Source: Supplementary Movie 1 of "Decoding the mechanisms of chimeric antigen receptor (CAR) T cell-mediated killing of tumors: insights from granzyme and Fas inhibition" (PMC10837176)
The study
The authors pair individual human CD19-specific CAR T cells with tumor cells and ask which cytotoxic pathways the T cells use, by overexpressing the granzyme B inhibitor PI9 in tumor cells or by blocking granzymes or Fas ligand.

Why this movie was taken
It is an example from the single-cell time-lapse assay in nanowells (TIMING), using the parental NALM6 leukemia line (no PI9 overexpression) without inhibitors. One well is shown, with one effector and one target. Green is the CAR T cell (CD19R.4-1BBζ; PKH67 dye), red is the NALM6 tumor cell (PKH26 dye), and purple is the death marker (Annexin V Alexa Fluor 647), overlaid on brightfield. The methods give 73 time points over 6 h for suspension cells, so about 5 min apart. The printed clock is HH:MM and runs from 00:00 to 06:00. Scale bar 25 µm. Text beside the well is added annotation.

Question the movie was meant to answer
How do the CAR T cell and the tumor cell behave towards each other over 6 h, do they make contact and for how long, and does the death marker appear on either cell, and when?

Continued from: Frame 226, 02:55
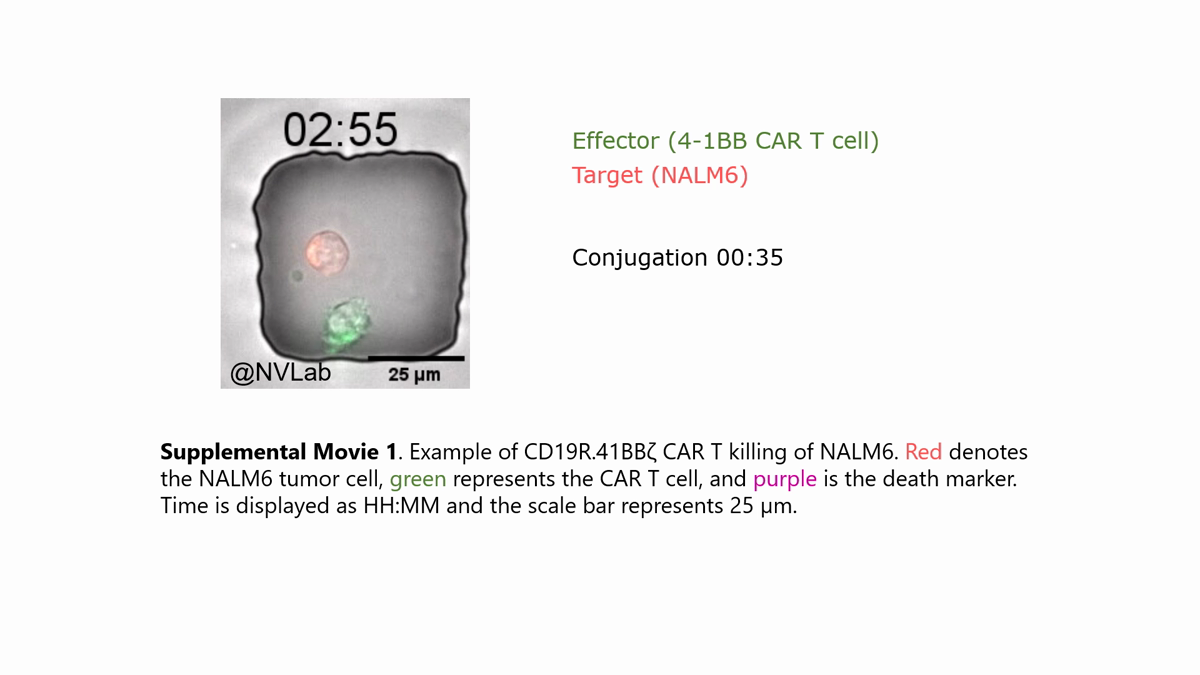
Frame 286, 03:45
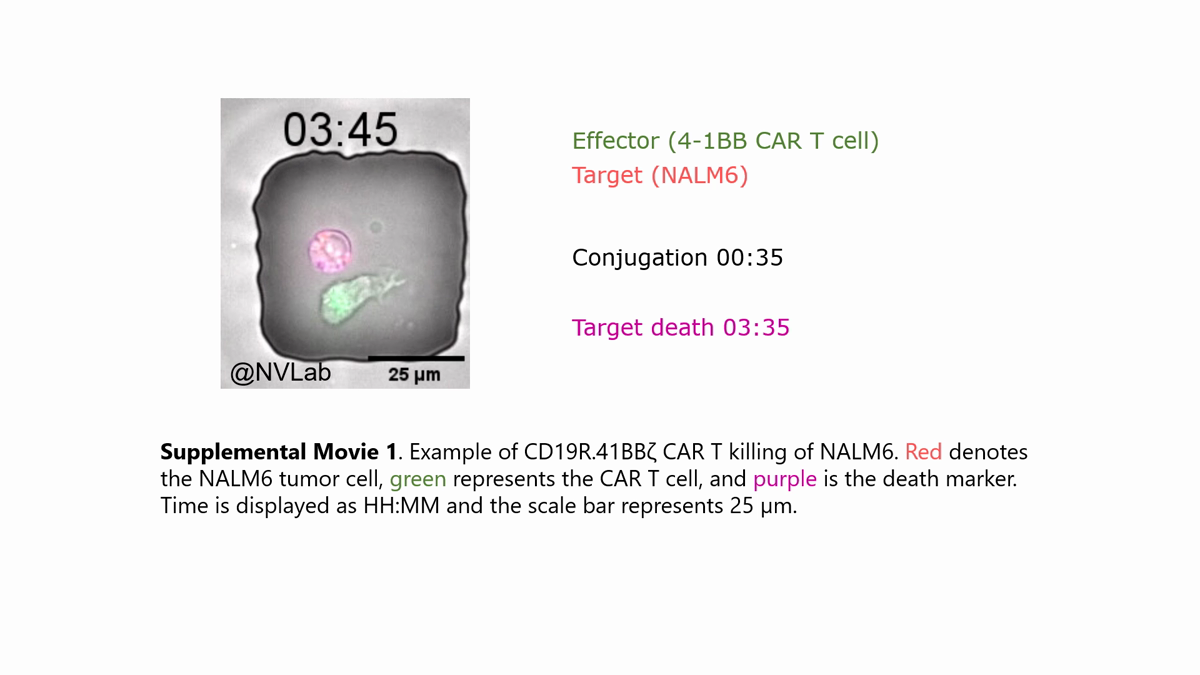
The NALM6 cell is now dying, probably by apoptosis, and it deforms after the CAR T cell has separated. At 03:00 its outline is still smooth, with PKH26 gathered on the side of the last contact. At 03:05 that side bulges and tapers toward the T cell, about 5–6 µm away. By 03:10 the dense cell body has contracted to about 8 µm and blebs crowd the same side. In other work, caspase-cleaved ROCK1 drives such contraction and blebbing (PMC8087448). A thin strand now runs from the blebs to near the T cell, and by 03:15 the target is a teardrop whose stretched envelope reaches it. The strand may be a membrane tether left from the conjugate, or an apoptotic protrusion. By 03:20 the target is round again, about 11 µm across, around its dense body.

Annexin V is barely detectable at 03:15, faint at 03:20–03:25, clear by 03:35 (the authors' death time) and stronger by 03:45, with most signal on the side that faced the T cell. It reports phosphatidylserine exposure, possibly with membrane leakage.

Death thus registers 3 h after conjugation and 40 min after separation. Deformation before the renewed contacts at 03:15 and about 03:25 favours a hit delivered during conjugation, though these contacts or a tether could have added to it; granzymes and Fas ligand remain indistinguishable. The T cell stays motile and Annexin V-negative, so it survives its kill.

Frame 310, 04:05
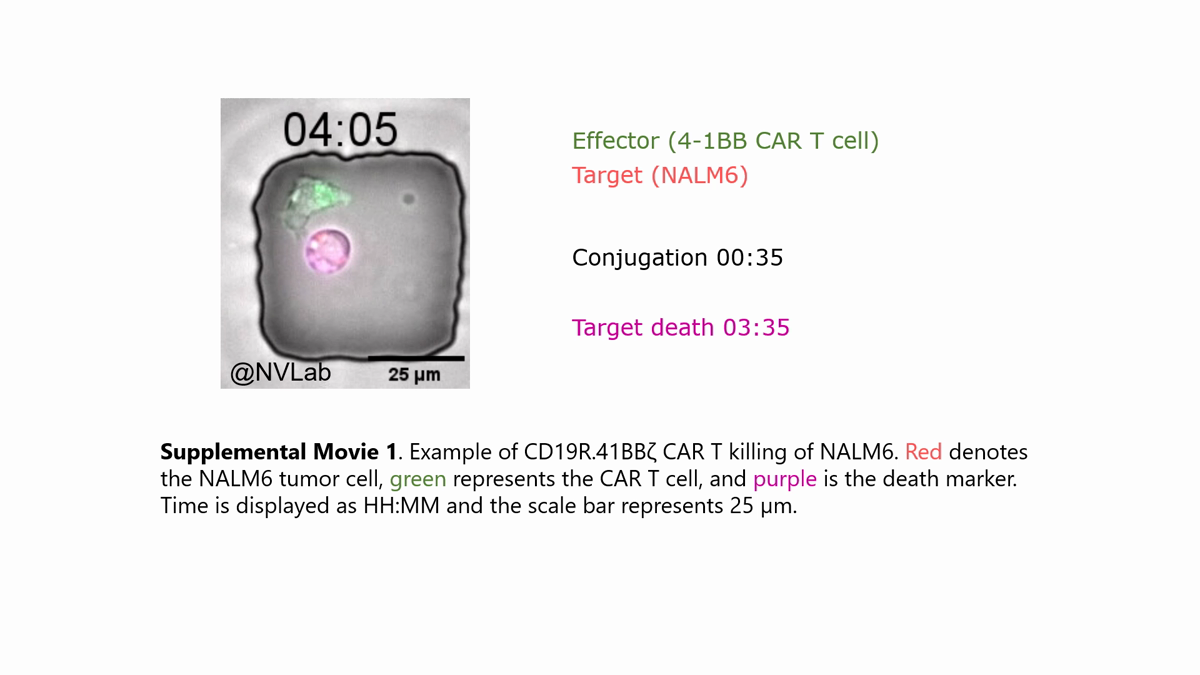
The CAR T cell has gone back to fast crawling while its target advances further into death. Its body moves about 20 µm across the well from 03:45 to 03:50, roughly 4 µm/min, matching its fastest run before conjugation. It then turns back, reaching a thin process to the edge of the NALM6 cell at 03:55, skirts it at 04:00 and lies against the far wall at 04:05, with only a faint lobe near the target. It does not round up or halt as it did after first contact, so any remaining CD19 is not visibly restoring a stable conjugate. Its PKH67-bright vesicles mostly trail behind a thin, faint front, as in a polarized T cell, and it shows no clear Annexin V.

The NALM6 cell stays in place while its Annexin V signal strengthens modestly. It remains round at about 11–12 µm, with coarse texture and no new blebs or fragments. Phosphatidylserine exposure is probably spreading, perhaps with the membrane becoming leaky, but this view cannot separate surface from internal binding.

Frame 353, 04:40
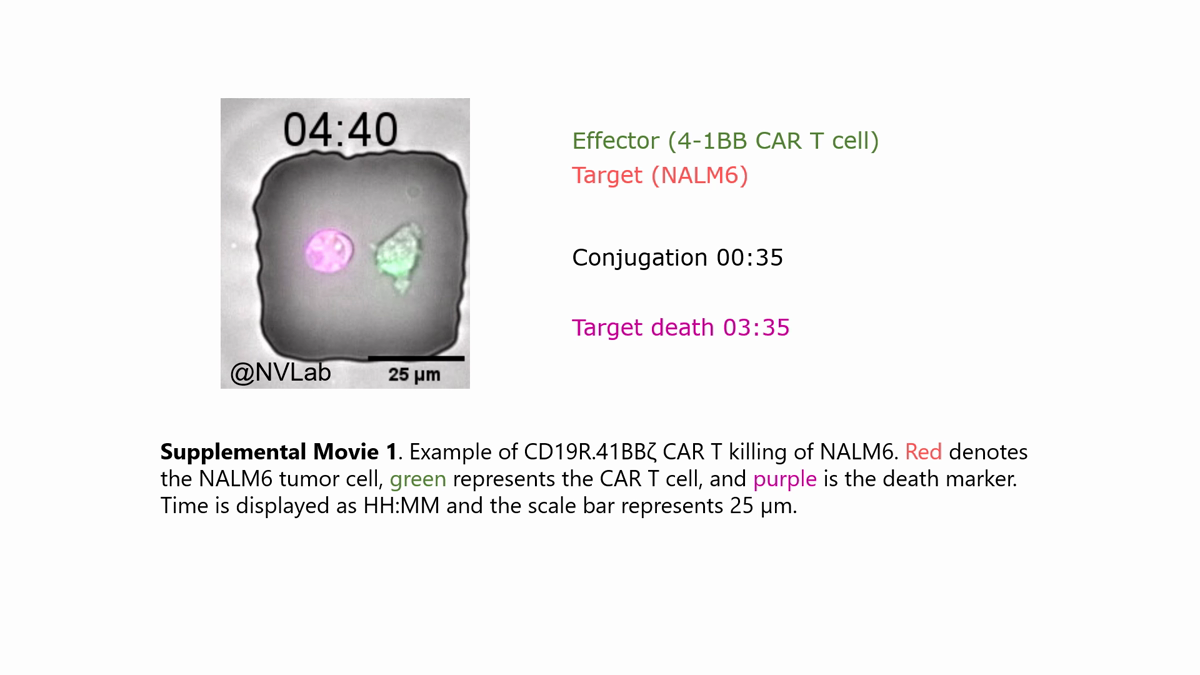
The CAR T cell keeps patrolling after its kill, and renewed contact with the dying target does not hold it. By 04:15 it has reversed from the side wall and its faint front overlaps or touches the edge of the NALM6 cell, yet by 04:20 it is about 28 µm away near the opposite corner. At 5–6 µm/min this is its fastest run yet. PKH67-bright vesicles trail the pale, broad front, strengthening the reading of an actin-driven front and a uropod behind. It then slows and reorients, and by 04:40 is back within about 5 µm of the target, ragged and still without clear Annexin V. The dying cell may offer too little signal or adhesion for a new synapse, but a brief contact cannot show that CD19 is lost.

The NALM6 cell stays put while Annexin V becomes stronger and more even, consistent with wider phosphatidylserine exposure or dye entry through a leaky membrane. It does not fragment, and its slightly larger, softer outline could mean early swelling or a focus change.

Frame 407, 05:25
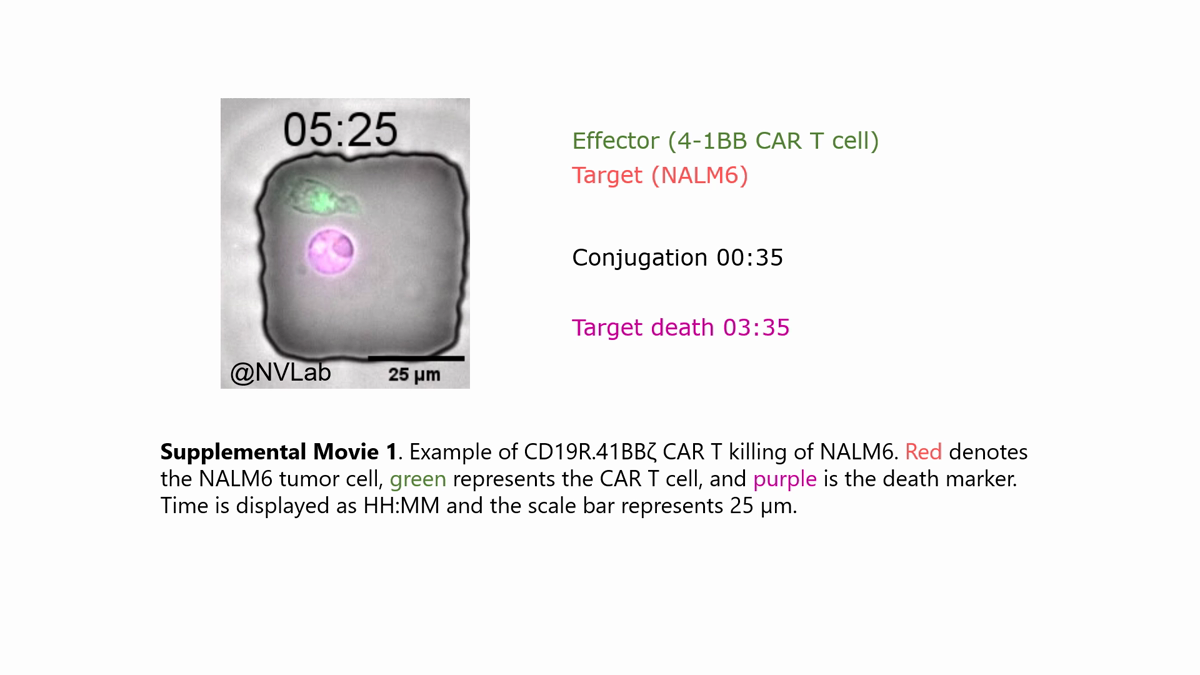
The CAR T cell keeps touching and passing its dying target without re-forming a lasting conjugate. At 04:45 its compact body rests against the NALM6 cell with a process stretched away. By 04:50 it has moved around the target, and it stays very close through 05:00, when a pale front reaches out to the well wall. At 05:05 its vesicle-rich body presses on the target again, trailing a thin tail with a PKH67-bright tip, but by 05:10 it has left. It crosses to the far side of the well by 05:15, covering about 16 µm in 5 min, runs along the wall at 05:20 and returns by 05:25 to lie some 3 µm away. Its actin-driven motility thus persists well after the kill, with no clear Annexin V. Whether CD19 is lost or simply insufficient to restore adhesion remains unresolved.

The NALM6 cell is partitioning internally rather than fragmenting. A crescent at its edge (04:45–04:50) becomes a sharply bounded, round compartment about 5 µm across by 05:00, and a second, fainter one lies on the opposite side. Which of them is sharp depends on focus: at 05:20 only the second stands out, and by 05:25 the first is back. They could be vacuoles, fluid-filled blebs seen face-on or condensed nuclear material. Annexin V stays strong without a clear further rise, and the diameter holds near 12 µm, so the swelling suspected earlier has not progressed and frank lysis is not visible.

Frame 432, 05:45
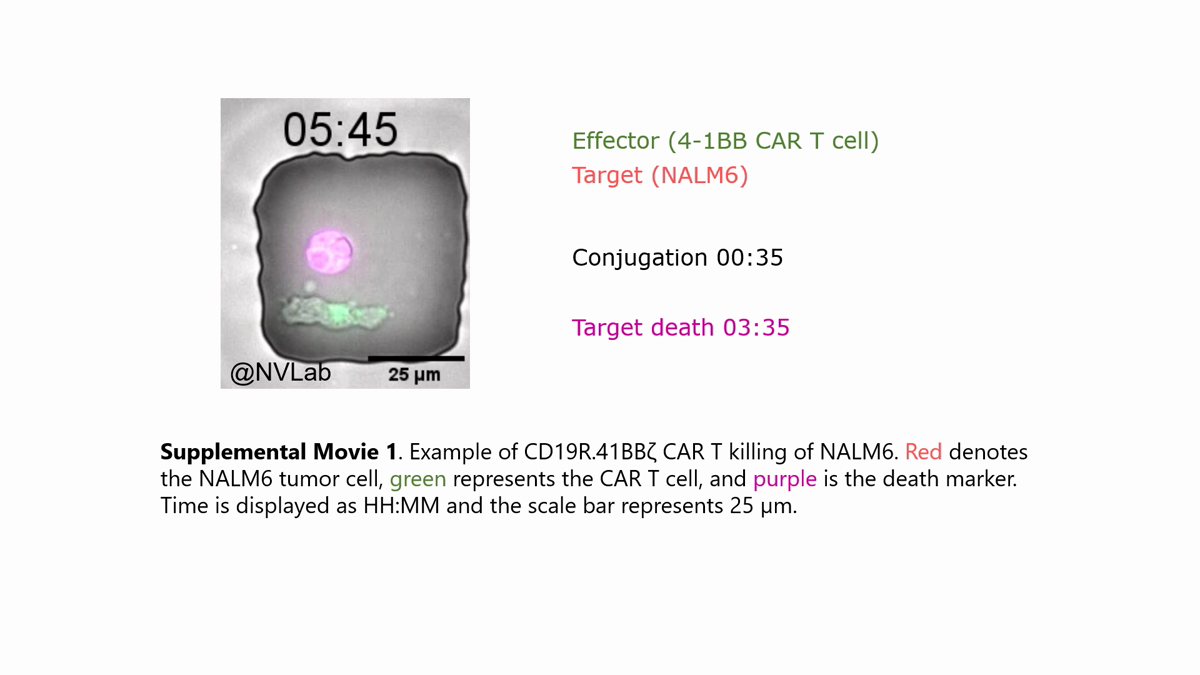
The CAR T cell goes on cycling between crawling, rounding and stretching around its dead target, with only a brief apparent touch. At 05:30 it lies against the NALM6 cell with a PKH67-bright spot near the contact. That could be vesicles gathering toward the target, but it may simply mark the vesicle-rich rear. By 05:35 the cell body has moved about 22 µm past the target, over 4 µm/min, trailing a thin process. It rounds up within about 2 µm of the target at 05:40, then stretches to roughly 28 µm by 05:45 with pale lobes on both sides of its central vesicles. Protrusions at both ends suggest competing actin fronts before a new direction is chosen. It shows no clear Annexin V.

The NALM6 cell stays about 12 µm across, strongly Annexin V-positive and unfragmented. By 05:45 the first compartment is less sharply set off and the second, already present earlier, is clearer. The same exchange accompanied a focus change at 05:20, so this does not show further breakdown. The outline is slightly scalloped beside the second compartment, so the surface may be bulging a little there, but the internal partition is otherwise stable.

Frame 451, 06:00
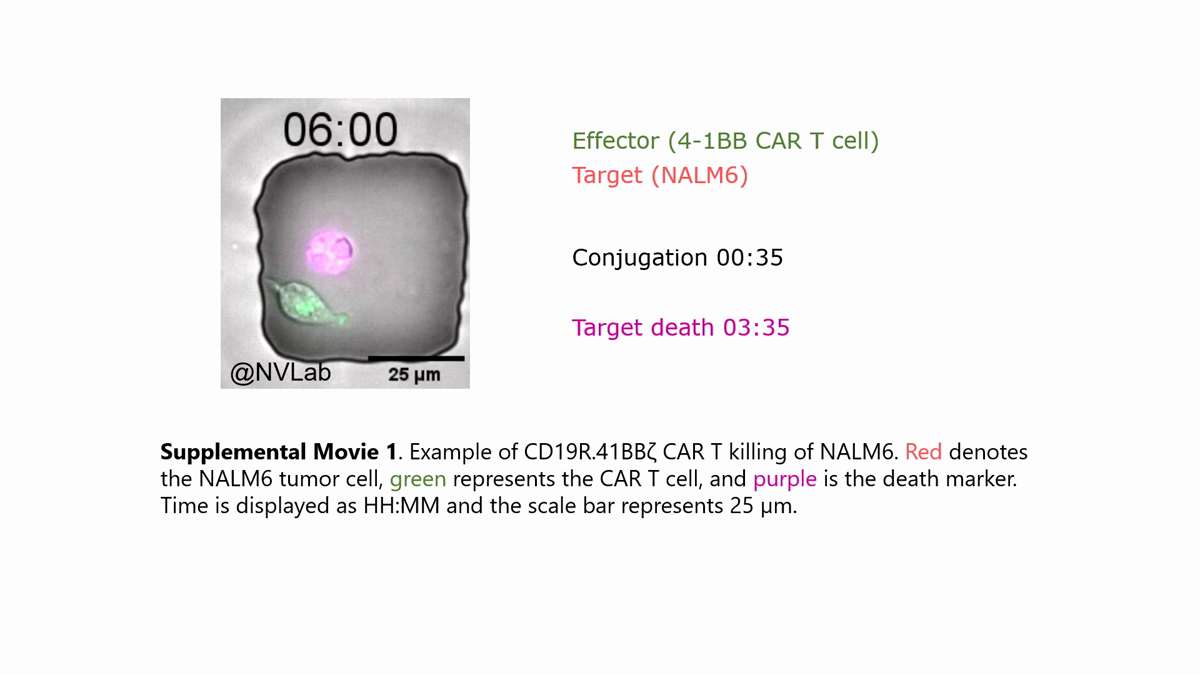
The CAR T cell resolves its competing fronts, pulling in one end and settling toward the side wall. Between 05:45 and 05:50 it shortens from about 28 to 17 µm, leaving a PKH67-bright bead a few µm behind. By 05:55 a tapered tail reaches that same spot, so the bead was probably an adherent uropod tip on an unresolved tether, though a shed fragment is possible. The cell comes very close to or touches the NALM6 cell at 05:55, then ends at 06:00 spindle-shaped, about 3 µm away, moving only about 1 µm/min and without clear Annexin V.

The dead target remains about 12 µm across and strongly Annexin V-positive. Its first internal compartment is sharply bounded again, so the softening at 05:45 was probably focus or rotation. The cell is partitioned inside but has not fragmented.

The sequence is thus about 135 minutes of mobile contact, release, contraction and blebbing with a brief renewed contact at 03:15, then Annexin V, with a surviving effector. It supports contact-initiated killing, but cannot separate granzymes from Fas ligand, say which contact delivered the hit, or test serial killing with one target.

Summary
A CAR T cell must touch its target to kill it: the receptor binds CD19, and the T cell can then deliver perforin and granzymes or engage Fas. Here the T cell first crawled and paused without visible homing (00:00–00:30), then met the NALM6 cell at 00:35. They stayed together at every sampled time until 02:50, about 135 minutes, while the T cell repeatedly changed sides, so the contact was long-lasting but mobile. By 02:55 the T cell had let go of a target that was unblebbed and Annexin V-negative, though its PKH26 signal was gathered on the side last touched. The NALM6 cell bulged on that side at 03:05, then contracted and blebbed by 03:10. A thin strand ran toward the T cell, and at 03:15 the stretched target touched it again. Annexin V was faint at 03:20–03:25 and clear by 03:35. This order suggests apoptosis started by a hit delivered during conjugation. The T cell then crawled at up to 5–6 µm/min, touching the target only briefly, and stayed Annexin V-negative. At 06:00 the dead target was partitioned internally but had not fragmented.

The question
The movie answers this clearly for this pair, at 5-minute resolution. The cells are apart at 00:30, touch at 00:35, remain conjugated through 02:50 (for example 02:40) and are separate at 02:55, with brief renewed contacts from 03:15. Annexin V appears only on the NALM6 cell, faintly at 03:20–03:25 and clearly at 03:35. It keeps rising until about 05:00, then stays strong to 06:00. The authors' death time is 3 h after conjugation and 40 min after separation. The T cell shows no clear Annexin V throughout. Causation is only partly answered: deformation before the renewed contact supports a hit during conjugation, but one pair cannot exclude spontaneous death or a contribution from the later contact, and nothing here separates granzymes from Fas ligand.

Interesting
First, the T cell separated from its target before visible blebbing, yet a strand and a brief contact joined them again at 03:10–03:15. Early caspase activity may trigger release, or the T cell may simply have repolarized and left; the strand may be a leftover membrane tether or an apoptotic protrusion. The order is well supported, the cause uncertain. A caspase reporter in targets, with and without caspase inhibition, and a membrane label imaged every few seconds would test it.

Second, the T cell moved around its target during conjugation. The opposed movements suggest the pair pivots, and the overlaps suggest the T cell also crawls over its target, perhaps with a mobile synapse. In other work, 4-1BB CARs make longer contacts than CD28 CARs (PMC11721525). Side changes are clear, the mechanism is not. Imaging actin, the centrosome, lytic granules and calcium in 3D at intervals of seconds would help, with perforin-pore calcium influx in the target timing the hit.

Third, later contacts with the dying target did not hold. CD19 or adhesion ligands may be reduced, or the T cell may be temporarily refractory. Confidence is moderate for brief contacts and low for the cause. One could stain CD19 and ICAM-1 on dying targets, and offer the same T cell a fresh target.

